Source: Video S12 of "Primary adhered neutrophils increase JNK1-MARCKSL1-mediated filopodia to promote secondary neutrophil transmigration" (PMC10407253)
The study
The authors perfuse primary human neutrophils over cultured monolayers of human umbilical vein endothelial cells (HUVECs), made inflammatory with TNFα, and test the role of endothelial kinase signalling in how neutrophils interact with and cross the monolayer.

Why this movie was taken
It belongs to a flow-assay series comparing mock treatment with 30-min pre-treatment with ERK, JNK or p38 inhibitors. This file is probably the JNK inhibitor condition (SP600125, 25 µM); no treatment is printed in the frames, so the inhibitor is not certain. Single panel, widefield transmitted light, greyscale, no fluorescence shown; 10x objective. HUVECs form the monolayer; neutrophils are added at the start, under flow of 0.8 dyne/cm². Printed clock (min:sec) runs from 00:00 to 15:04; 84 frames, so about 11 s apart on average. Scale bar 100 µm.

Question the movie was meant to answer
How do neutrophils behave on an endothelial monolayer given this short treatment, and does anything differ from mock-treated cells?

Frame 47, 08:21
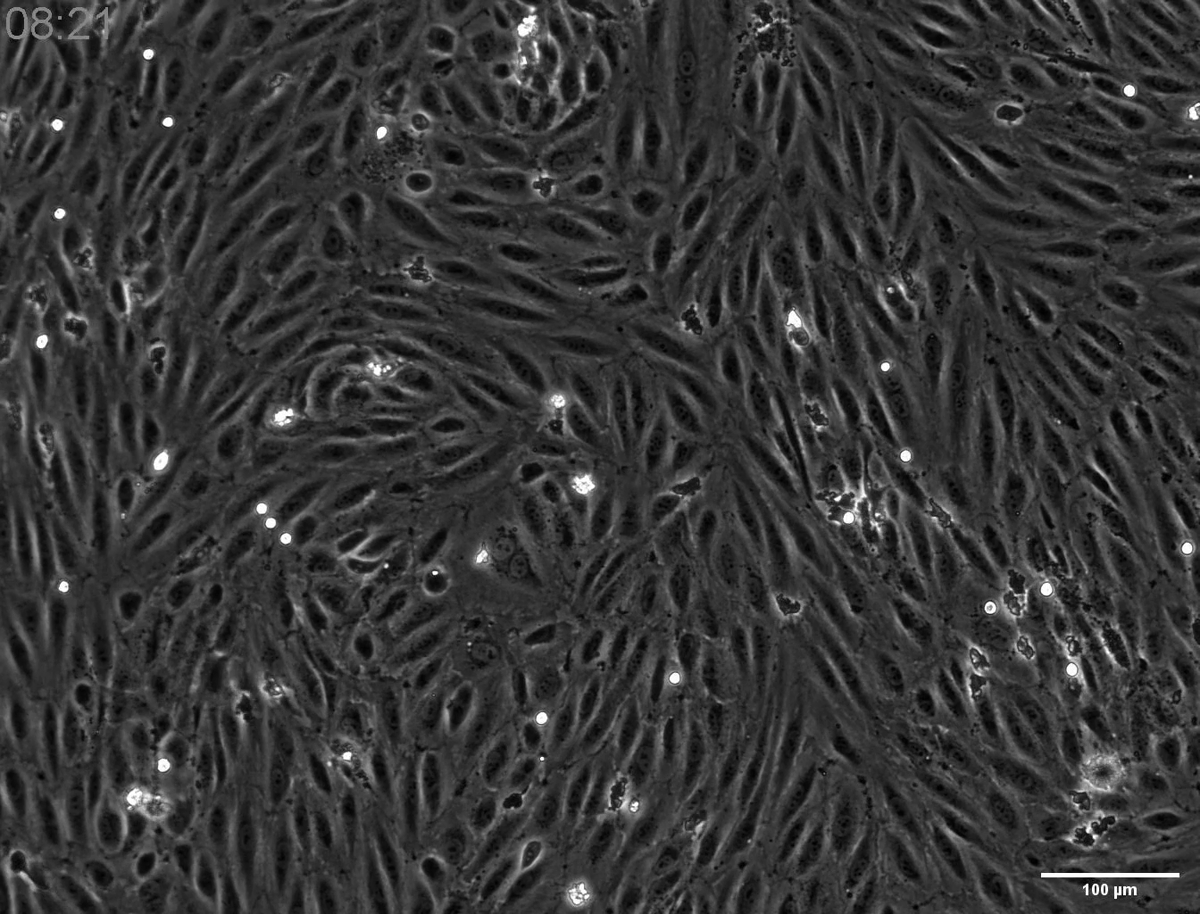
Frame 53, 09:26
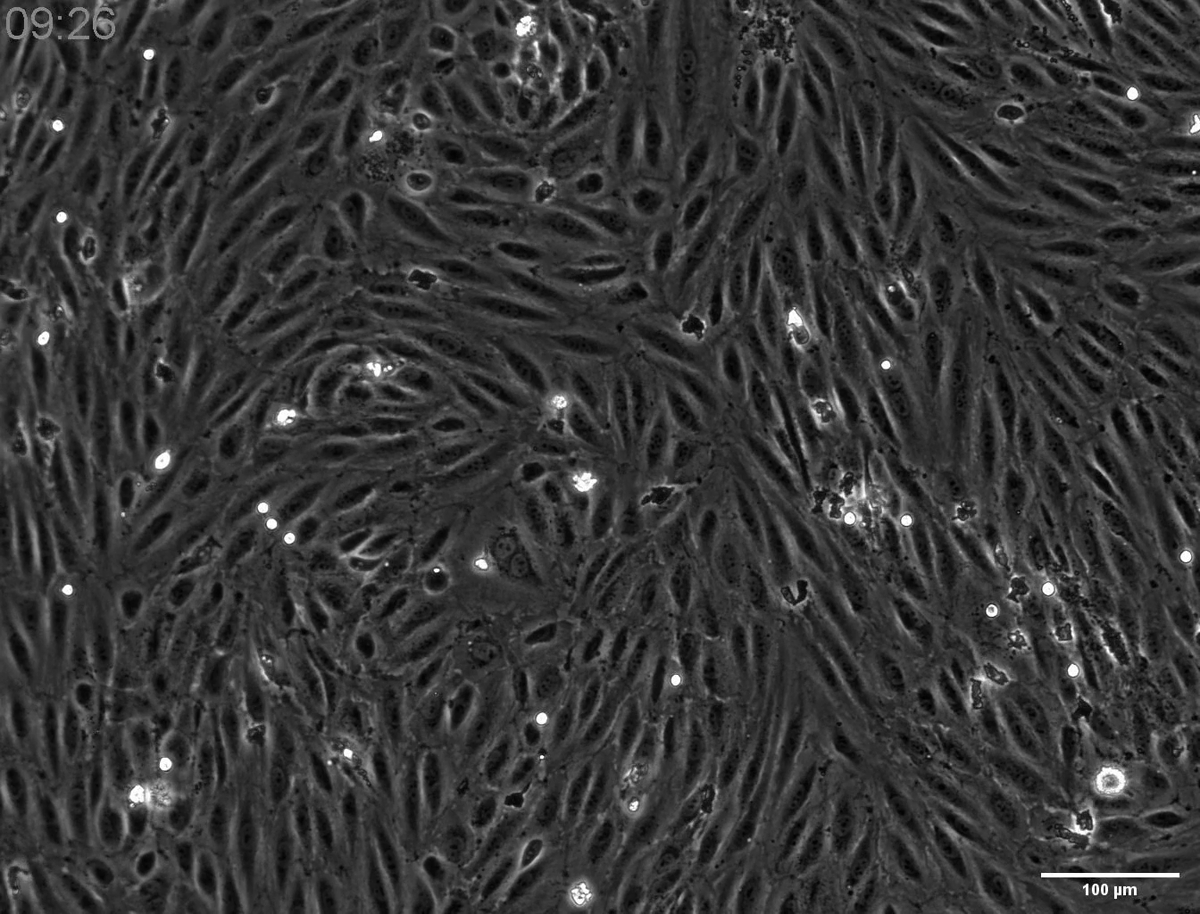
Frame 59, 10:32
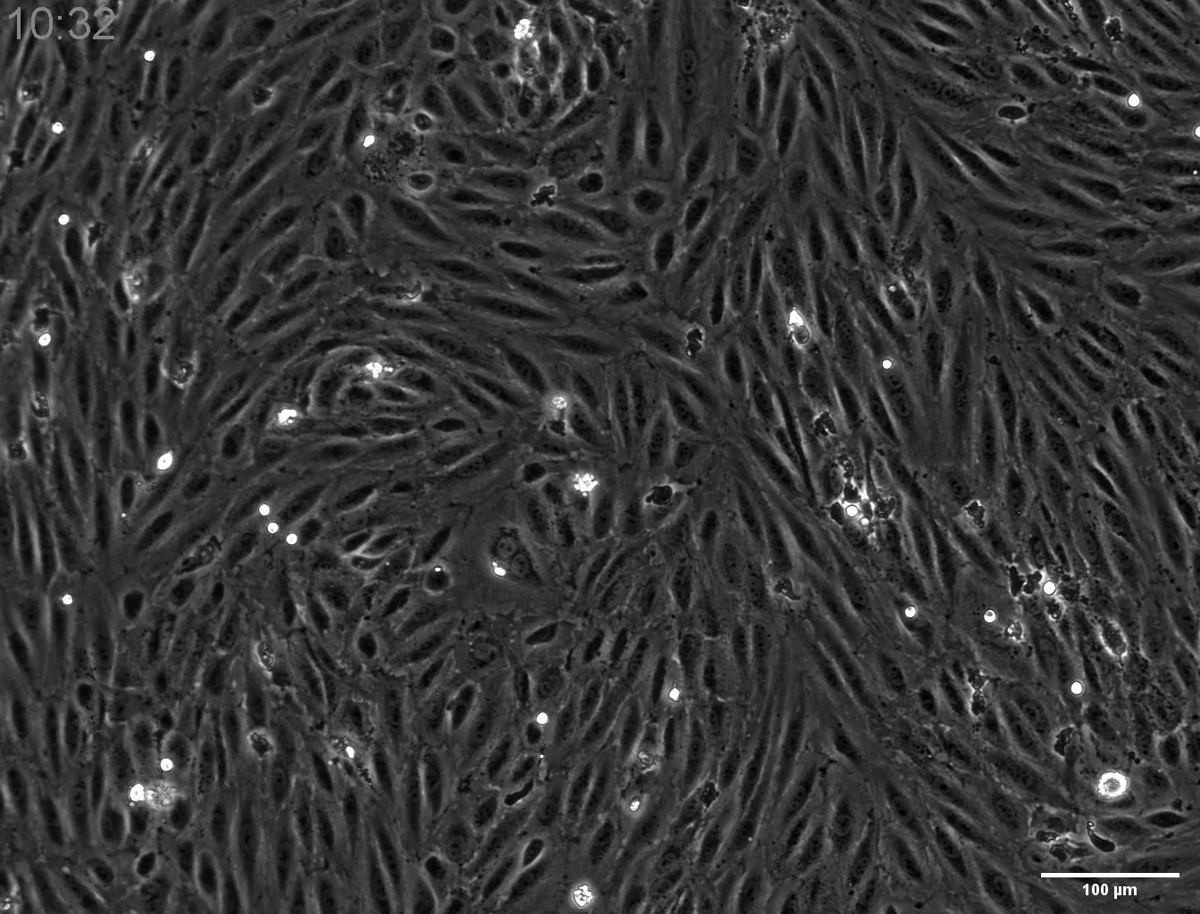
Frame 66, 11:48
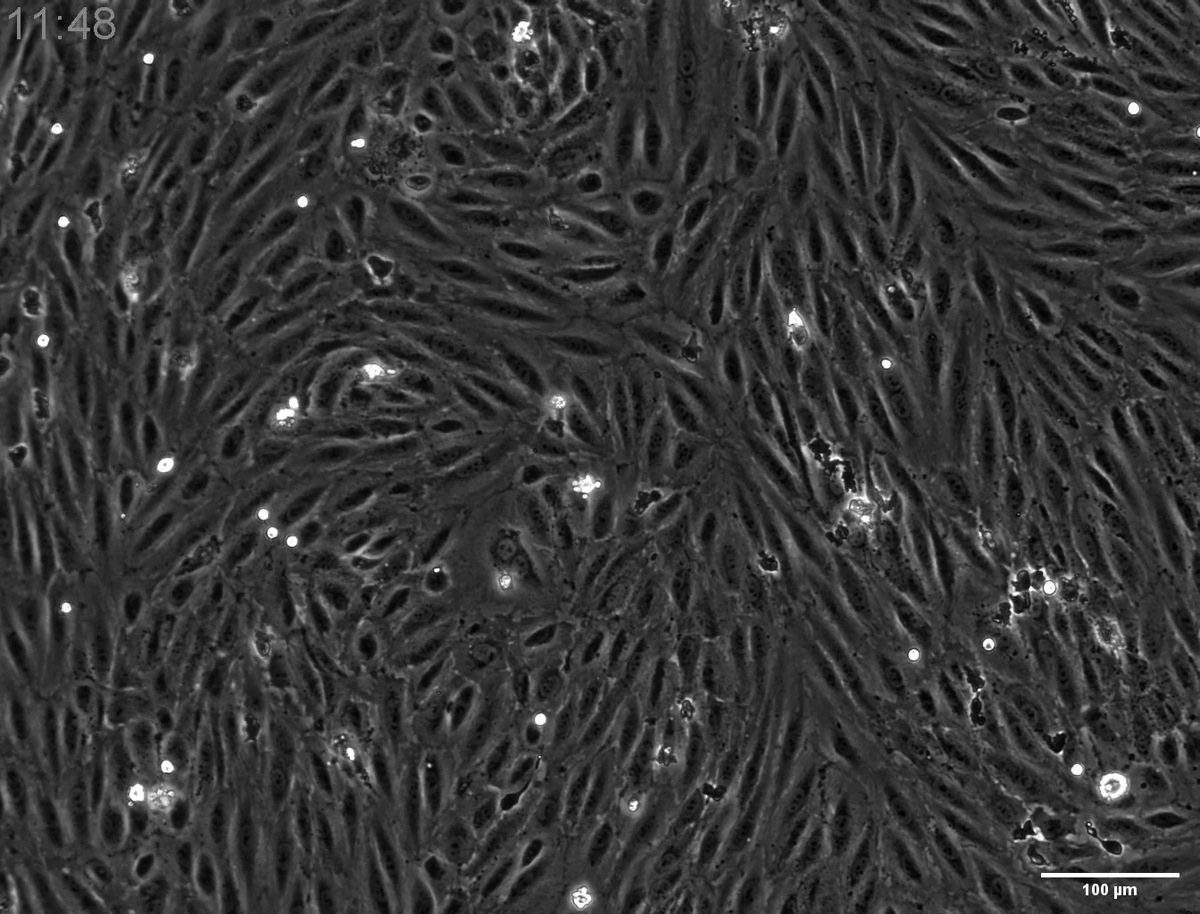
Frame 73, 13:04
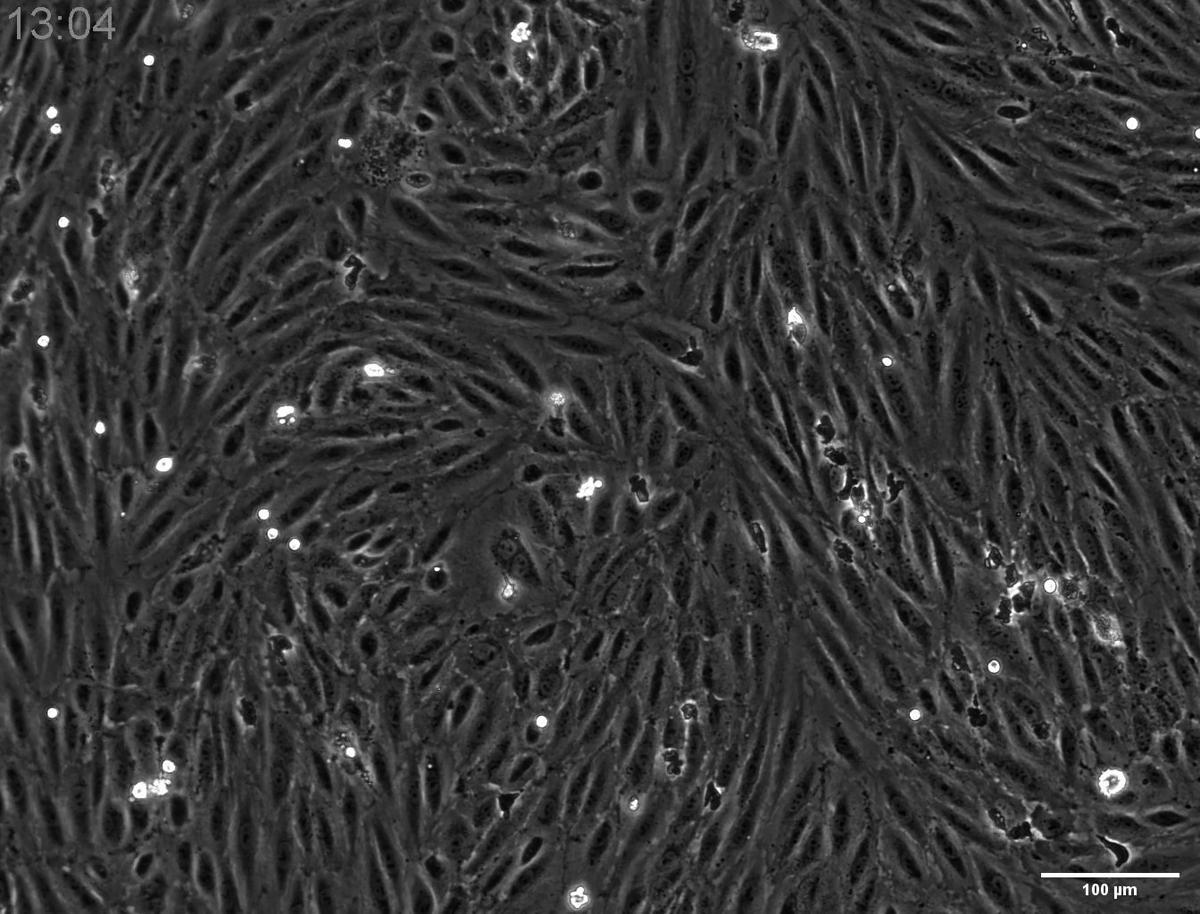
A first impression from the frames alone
One cell stop-and-go rolls for over seven minutes, slowing but neither arresting nor crossing. The notes describe a newcomer moving in steps (08:21), a roller (09:26, 10:32) and a sliding cell that slows (13:04, 15:04). On the sheets these line up on one almost straight path and are probably the same cell. It covers roughly 250 µm in about 7.5 min, with pauses near 08:21, 09:26, 10:32, 11:48 and after 13:37, and stays round. Known selectin rolling is usually faster and ends in release or integrin arrest. A long, slowing, stop-and-go run suggests a cell whose bonds repeatedly hold and fail without full β2-integrin activation (inference). Pauses might fall at endothelial junctions or sticky cells.

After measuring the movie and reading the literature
One white blood cell rolls unusually long
One round cell rolled slowly and unevenly downstream for over seven and a half minutes without stopping for good or spreading out; its speed matches published slow rolling, and only the length of the run is unusual.

What cannot be tested comes first. The movie has no adhesion-molecule blockade, integrin reporter or cell marker, and its 10.9 s spacing hides rotation. The cause of this cell's behaviour, and even rolling as opposed to sliding, is inferred. The count is one cell in one movie.

What is seen is clear. A round, phase-bright cell enters view in frame 42 and is found in 43 of 43 frames to the end, with nearly constant size and no other round cell taking over its path. It moves 270 µm in 458 s, a mean of 0.59 µm/s and median step of 0.32 µm/s, and never spreads or darkens as crossing neighbours do. Stationary cells moved at most 12 µm.

Two parts of the first description need correcting. The 'pauses' are mostly creep: only 1 of 42 steps is below 0.05 µm/s. Slowing is not steady, since the cell bursts ahead at frames 71-74 before creeping again. Dwell at endothelial borders found no support, though one path gives little power.

The interpretation assumed that known rolling is usually faster. However, leukocytes roll at 0.50 µm/s on E-selectin and 0.36 µm/s when ICAM-1 is added and beta2-integrins partly engage. Jerky rolling is described as characteristic, and tether breakage gives jumps. Bonds that hold and fail are a fair inference; failed integrin activation is not shown.

The duration is unusual, and this counts against calling the run wholly ordinary. Of 78 tracks of at least 40 intervals in four movies, this cell shifts 267 µm in 40 intervals; the next shifts 141 µm. Its uninterrupted run ranks first in 10 of 12 settings, not all. Shorter slow runs occur in 4 of 4 comparable movies, but the full behaviour in 0 of 4. The comparator inspected most closely was irregular and ended among crossing cells. Tracks break more in crowded movies, so the rank is approximate. Nothing ties one cell to JNK inhibition, and a contaminating or unhealthy leukocyte remains possible.

The paper reports no rolling in the passages found. Figure 4E's JNK-inhibitor crawling lengths appear to stop near 125 µm, so this cell is apparently not plotted. Supplementary Figure S1 shows kinase sensors only. The same laboratory elsewhere removes rollers by dropping very short tracks, a rule such a cell could pass.

Verdict: a real, well-tracked single case of a known behaviour, notable only for its length.

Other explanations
(a) A cell with defective beta2-integrin activation (first reader): about 10%. Published slow rolling involves partly activated beta2-integrin, so low speed does not point to failed activation; lack of arrest for 458 s is compatible with it. Untested.
(b) Contaminating lymphocyte or eosinophil, or an unhealthy rigid cell: about 15% (overlaps the best explanation). Percoll isolation, no marker in this movie; size like other round cells.
(c) Cells replacing one another: under 2%.
(d) JNK-inhibitor effect: under 5%. One cell in one movie, treatment not printed; shorter slow runs occur in the presumed mock, ERK- and p38-inhibitor movies. The absence of an equally long run in the mock movie (0 of 10 tracks of at least 40 intervals) is far too few to support an effect.
(e) Pauses set by junctions or sticky cells: no support. An earlier cell settled near (913,504), where the roller moved slowly in frames 50-53; a single coincidence.

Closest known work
Nearest: PMC4411303 (opened): E-selectin and beta2-integrin dependent slow rolling at 0.50 and 0.36 µm/s. Same speed range; differs in mouse cells, coated glass, population means. Left as new: only that one cell kept this up for 458 s on HUVECs.
PMC1839892 (opened): jerky stop-and-go rolling; P-selectin, sub-second pauses, faster (3-14 µm/s in the model).
PMC8230032 (opened): E-selectin slow rolling below about 10 µm/s; tether breakage gives jumps.
PMC4928115 (opened): tether breakage gives microjumps, at 10 dyn/cm2.
PMC9692129 (opened): P-selectin activates beta2-integrin over 1-2 min; this cell moves on for longer.
PMC10503216 (opened): same laboratory; drops tracks under four spots to remove rollers, a rule a minutes-long roller could pass.
PMC9719218 (opened): neutrophil rolling on P-selectin; not informative on long slow runs.

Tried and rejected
Rejected: identity swap; drift or repeated frames; dwell at bright borders or texture. My first count of comparison 'rollers' mixed long static cells with one or two jumps, some possibly link errors, and was replaced. The replacement, longest uninterrupted run, depends on settings: with speed threshold 0.03 and 5-interval smoothing other tracks rank first (534 s), and at 0.15 with 3-interval smoothing the mmc14 track does (316 against 283 s). The 40-interval displacement test does not need a speed threshold. The idea that such a run is common in the other movies was rejected by that test.

